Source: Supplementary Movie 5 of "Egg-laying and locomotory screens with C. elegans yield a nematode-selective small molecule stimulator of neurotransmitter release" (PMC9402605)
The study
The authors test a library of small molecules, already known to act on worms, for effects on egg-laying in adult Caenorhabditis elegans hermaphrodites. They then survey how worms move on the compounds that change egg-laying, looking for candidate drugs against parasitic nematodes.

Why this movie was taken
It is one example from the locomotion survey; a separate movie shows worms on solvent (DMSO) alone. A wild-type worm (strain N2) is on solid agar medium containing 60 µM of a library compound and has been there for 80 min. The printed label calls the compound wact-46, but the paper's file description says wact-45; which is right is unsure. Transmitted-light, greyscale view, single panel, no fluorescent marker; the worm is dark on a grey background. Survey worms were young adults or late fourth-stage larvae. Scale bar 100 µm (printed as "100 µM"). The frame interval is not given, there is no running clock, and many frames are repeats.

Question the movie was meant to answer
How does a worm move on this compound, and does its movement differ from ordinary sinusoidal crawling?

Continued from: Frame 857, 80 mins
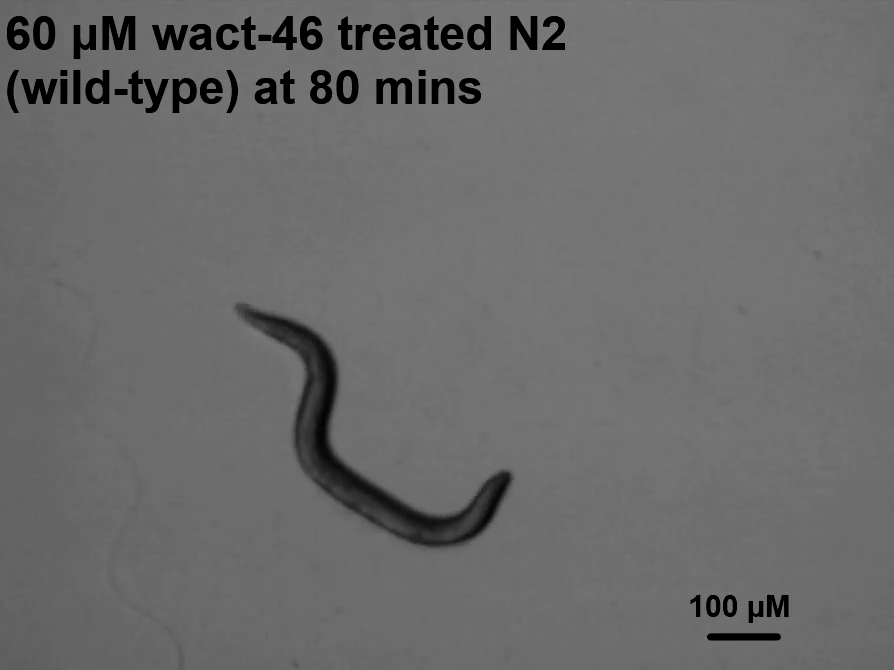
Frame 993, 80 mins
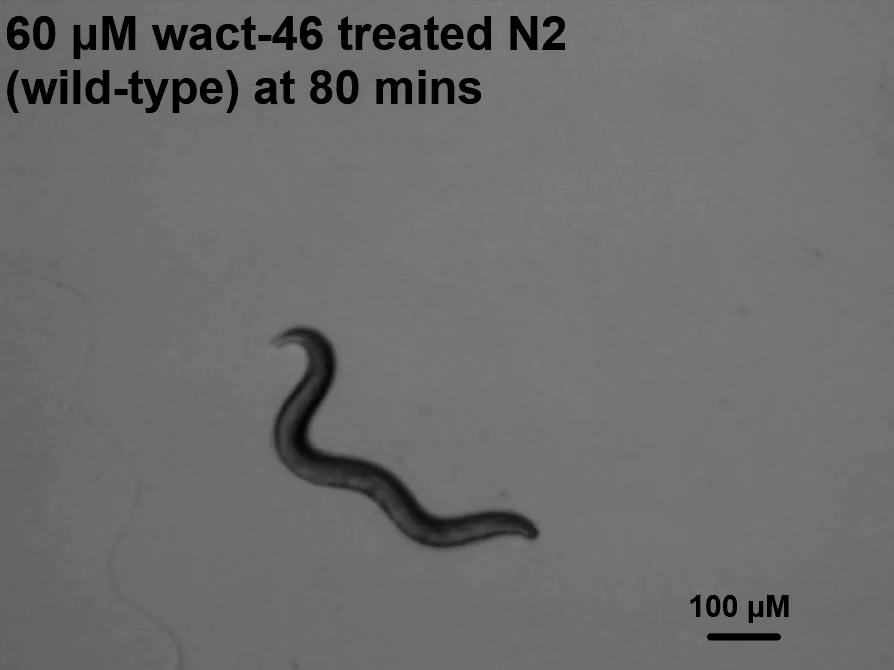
The worm keeps swinging its head but barely advances at the front, while the rest of its body gathers into shorter, deeper bends. With the agar still, the head curls further, flips outward, partly swings back, then settles into a shallow outward bend. The deep anterior bend passes back from about 15% to about 25% of body length, mostly early, but it slips tailward on the agar by nearly as much, so the wave moves without giving the front much ground.

The rear moves more than the front: the tail is drawn in by roughly 10% of body length, mostly early, and its tip tightens into a hook. The straight region behind the anterior bend bows into a new counterbend, and the bend behind that deepens and slips sideways by about half a body width.

This counterbend is not seen travelling from the head; it grows in place, just behind where the head's earlier half-wave had been flattened. It may be that half-wave re-emerging, rear muscle pushing against a stalled front, or a bend generated locally, since other work finds that mid-body motor neurons can make their own rhythm (PMC5780042). Poor traction or weak head-to-body coupling would both fit, but neither shows that the compound caused it.

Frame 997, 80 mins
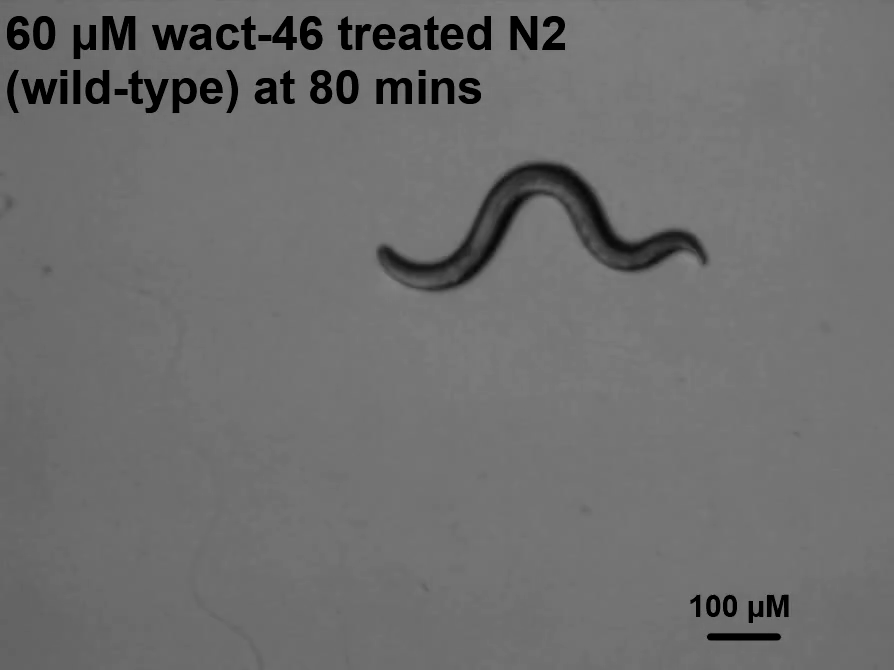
The recording is cut here, and when it resumes the worm lies elsewhere and faces another way, so an unknown stretch of behaviour is missing. Judged against the same marks on the agar, its middle is about 0.6 body lengths from where it was and the tail-to-head axis has rotated by roughly 140°. This is probably the same animal, being of similar length and near the same place. The route and the time taken were not recorded. A forward run around a wide turn or a long reversal along a curved path could both end here, so the move says nothing about speed, and I would not assign it to B- or A-type drive.

The body now has alternating bends from head to tail, with a deep mid-body arch between opposite bends and a small terminal tail hook; the fine point still marks the tail. Dorsal and ventral muscles are therefore contracting in good spatial alternation, although this posture does not show wave direction. It is a more regular wave than before the cut, so any poor head-to-body coupling was at most intermittent. Turning is also normal behaviour, so this does not show a drug effect.

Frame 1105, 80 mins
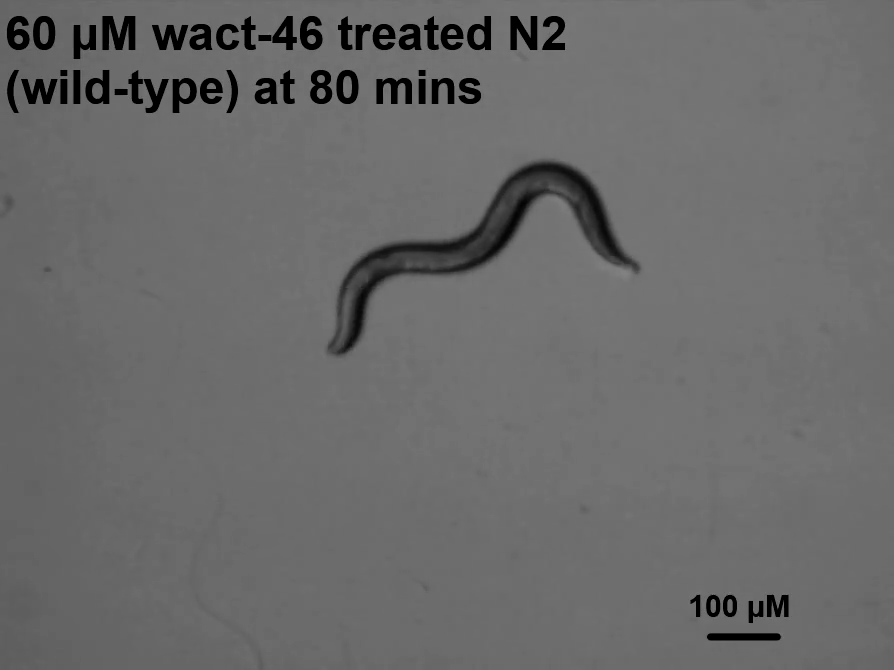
The worm crawls forward and passes bends tailward, but the ground is gained in two parts, around a head search. Against the still agar, the mid-body arch hardly moves while about 20% of body length slides through it, so the arch now lies about two-thirds of the way from head to tail. The tail is drawn in, loses its hook and nearly straightens, as a wave running off the end should.

Roughly half of this advance comes early, as the head curls deeply to one side. The body then stops and slips back by 2-3% while the head unwinds and swings across to the opposite side. There it starts a new half-wave and slowly extends, with a slight counterbend at the tip. The deep anterior bend loses about half its depth as the head unwinds, yet it is not erased: it passes back from about 20% to 45% of body length as a shallower trough and then holds its depth.

B-type drive and stretch feedback therefore probably still work behind the head, while head-motor activity reshapes each new bend. This supports intermittent progress over lasting failure of propagation; a drug effect remains unproven.

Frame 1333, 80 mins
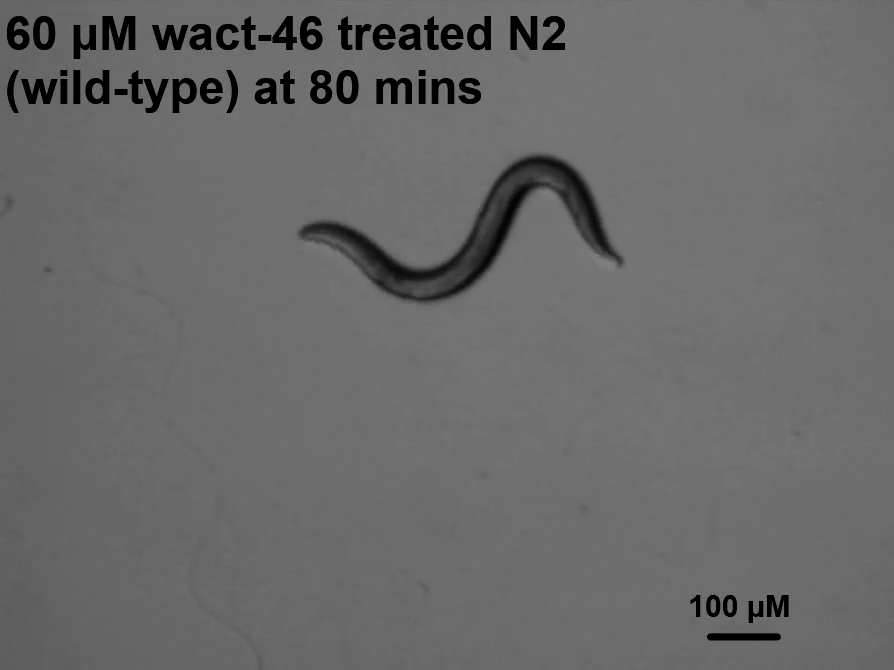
The worm makes a small advance, backs in two steps, and then redirects its head before going forward again, so its direction changes quickly and little ground is gained. Against the still agar, the tail is first drawn in by about 3% of body length. The body then slips back by about 4% and, after hovering with the head hooking ever more deeply to one side, by about another 4%. The tail tip turns outward in this second step, again suggesting brief A-type drive.

During that second step the front third swings right across to the opposite side. The anterior half-wave the worm had just built is therefore erased where it formed, and the bend behind it opens, then settles as a broad trough. As the body goes forward again by about 8% and the tail is drawn in and straightens, the head tip begins a counterbend, as expected when B-type drive resumes.

The mid-body arch hardly moves, so the swing is mainly head and neck muscle changing sides. Untreated worms also often reorient after reversing; what stands out here is how often runs are cut short, which needs the solvent control to interpret.

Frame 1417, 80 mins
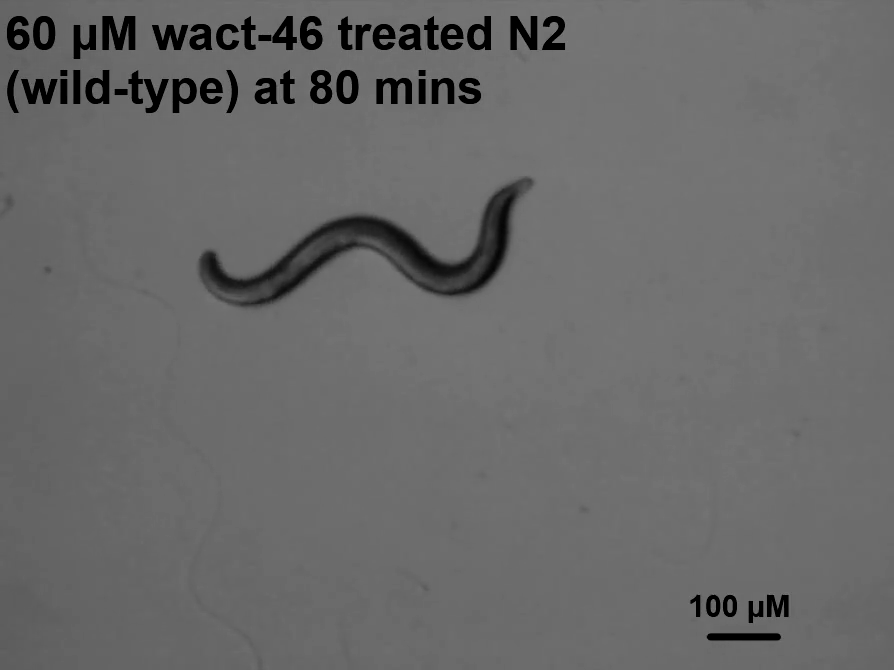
The worm sustains a forward run, with bends passing tailward in order, so its crawling circuit can still complete most of a coordinated cycle on the compound. Against the still agar it gains about 30% of body length with no visible reversal, its longest unbroken advance so far.

The head first bends further to the opposite side. The half-wave this builds is not erased: it reaches mid-body as the body slides through it. The trough ahead of the old mid-body arch shifts into the rear third, and that arch runs off the tail, leaving only a slight bend at the tip. The bends slip backward on the agar by roughly 5–10% of body length, so traction is good but imperfect.

Progress then slows before the head curls the other way, starting the next half-wave. B-type drive and stretch feedback probably work well during such runs. This weakens a lasting propagation fault; the earlier interruptions more likely reflect unstable direction or ordinary searching, which only the solvent control can separate.

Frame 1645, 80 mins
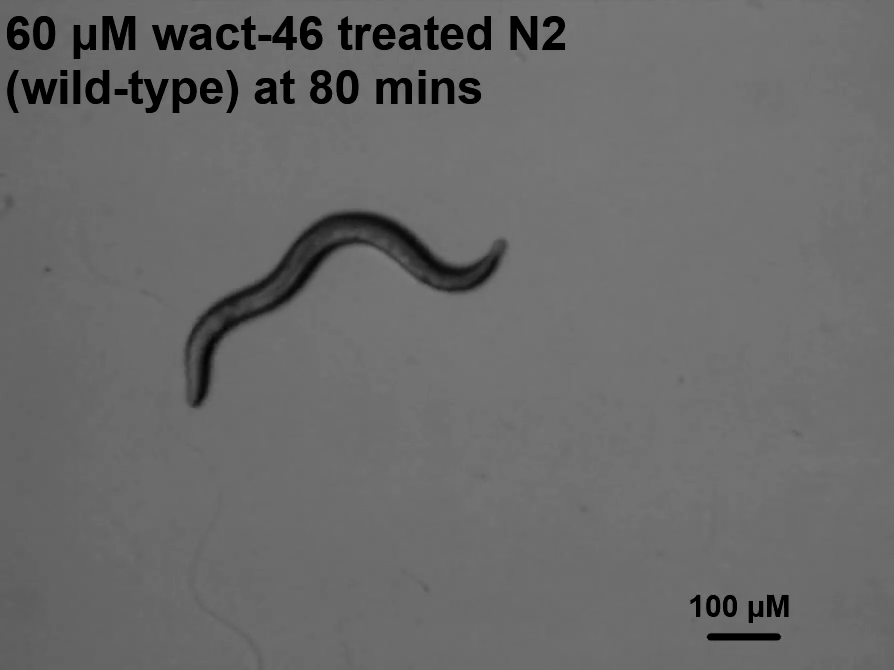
The worm breaks off its forward run and reverses, then recovers and gains new ground, again switching direction before the head's next half-wave can travel. Against the still agar, the head's hook unwinds and swings to the opposite side as the body backs by roughly 10% of its length, mostly in a late step. The tail is pushed out and curls into a deep bend, while the mid-body bends slip headward along the body. A bend growing at the tail fits A-type drive.

The body then slides forward through the same curves by a similar amount, unbending the tail, and the head hooks again. Progress slows while the head swings back across, largely flattening that hook where it formed, before a further advance of about 15%.

The net gain is only about 15%, despite strong two-sided bending and good traction. This favours frequent changes of drive and head redirection over muscle failure, but normal searching could still explain it without the solvent comparison.

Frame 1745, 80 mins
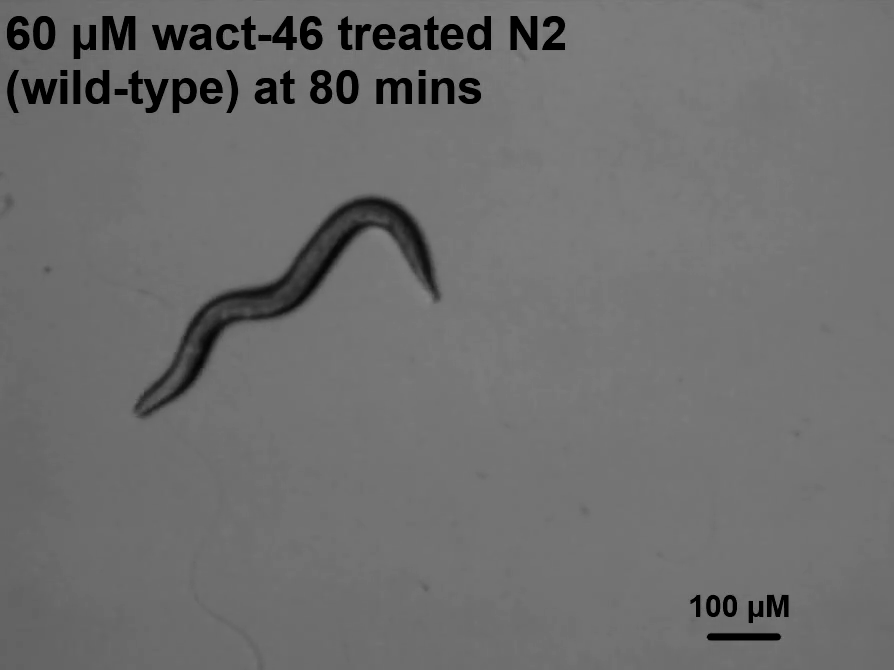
The worm crawls forward with a mid-course stall, and this time the posterior wave completes its exit at the tail. Against the still agar it gains roughly 10–14% of body length, more at the rear than at the front. Most of this comes early and fairly steadily: the tail is drawn in and its hook unbends while the head curls deeper to one side. The body then nearly stops and slips back by about 2%, too little to call a reversal.

The head next flips to the opposite side and advance resumes. The large arch passes from mid-body into the rear third and the tail straightens, so the bend behind it has run off the end. The arch slips only about 5% of body length on the agar, so traction is good.

The deep anterior bend partly flattens but survives behind the head's new counterbend, leaving alternating bends along the body. B-type drive and stretch feedback therefore probably remain effective, with the stall coinciding with the head's change of side. This fits slow or interrupted crawling rather than lost coordination; whether the compound is responsible remains open.

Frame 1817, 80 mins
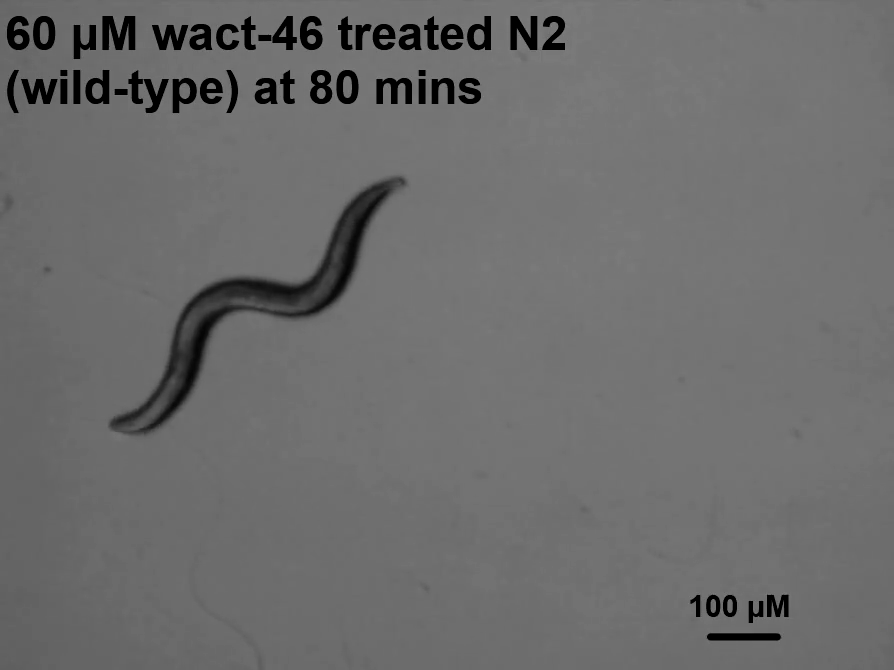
The worm keeps crawling forward and passes its posterior wave out at the tail, while its head again searches from side to side. Against the still agar it gains roughly 10-15% of body length, more of it early, as the head curls to one side. The big rear arch unbends where the tail is drawn around it, leaving only a slight bend at the tip. Later the front straightens toward the opposite side, largely erasing its curl, then bends back again. No reversal is visible during these swings.

Behind the head, the anterior bend deepens and lies farther from the tip, and the bend behind it shifts tailward by about 20% along the body. About a third of that shift is slip on the agar. B-type drive and stretch feedback therefore probably sustain the travelling wave even while head-motor circuits reshape the front.

The regular S-shape now argues against lost dorsoventral coordination. The persistent head swings may slow progress, but normal searching remains possible without the solvent comparison.

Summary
A worm crawls by contracting dorsal and ventral body-wall muscle alternately. In other work, head circuits start bends, B-type cholinergic motor neurons and stretch feedback pass them tailward, and A-type neurons drive backing (PMC5780042). None of these cells is visible here. Every frame is labelled 80 min without a running clock, so I give order only.

At first the worm, blunt head leading, advanced slightly, reversed, paused and restarted. It then shuttled along its own track, surging by up to about a fifth of its length and giving most of it back in reversals of 9–15%. It next made an advance of about a quarter of a body length that it kept, followed by wide head searches with almost no travel. The recording is then cut, and it resumes with the worm moved and turned. In the second part it alternated short advances, backing of 7–10% and head swings with one unbroken run of about 30% of body length. Toward the end it crawled forward in interrupted steps, finishing in a regular S-shape. Both muscle sides worked throughout.

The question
The worm still crawls sinusoidally on the compound: it is not paralysed, rigid or limp, and bends can travel from head to tail. It departs from smooth crawling in being interrupted. I count eight backward slides of at least 4% of body length, besides stalls and head swings that erase new bends. In the solvent movie, the one worm that could be followed alone slid forward about 1.8 body lengths over some 800 frames with no backward slide of 2% or more, its bends running steadily from head to tail. The treated worm gained only about 0.8 and 0.95 body lengths in parts of roughly 990 and 820 frames. Its deepest body bends were also about 1.7 times as sharp for its length. So its movement does differ from that control: jerky, stop-start and often reversed, but coordinated within each run. The authors' file list likewise names it a jerky uncoordinated ("jerky-unc") example. Slowing is likely only if both files play at the same rate, which is not stated. Untreated worms also reverse and turn (PMC8570696), and one animal per condition cannot establish how general the effect is.

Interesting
First, new head bends were often flattened or weakened near where they formed while posterior bends persisted or travelled. Head-steering activity may be poorly coupled to body drive, or backing drive may interrupt each run; several of the losses came during a reversal. I am confident of the observation, not of its cause. Curvature maps from timed recordings on compound and DMSO, plus calcium imaging of A- and B-type neurons and head motor neurons, would test it.

Second, a mid-body counterbend once grew in place while the head stalled, just behind where an earlier head half-wave had been flattened. It could be that wave re-emerging, local rhythm generation, which mid-body motor neurons can support (PMC5780042), or buckling as the rear pushed forward. I cannot rank these. Imaging calcium in B-type neurons and muscle would show whether activity precedes bending.

Third, by the printed bars this worm is about 0.6 mm long and the tracked solvent worm about 0.83 mm, so it may be younger, with no eggs distinguishable. Stage could then contribute to the difference. Confidence is low because bar calibration is uncertain; staging by vulval shape would test it. Worms in the paper's other movie labelled wact-45 coil into tight loops, which this one never does, so the printed label wact-46 may be right; repeating both compounds side by side would settle it.

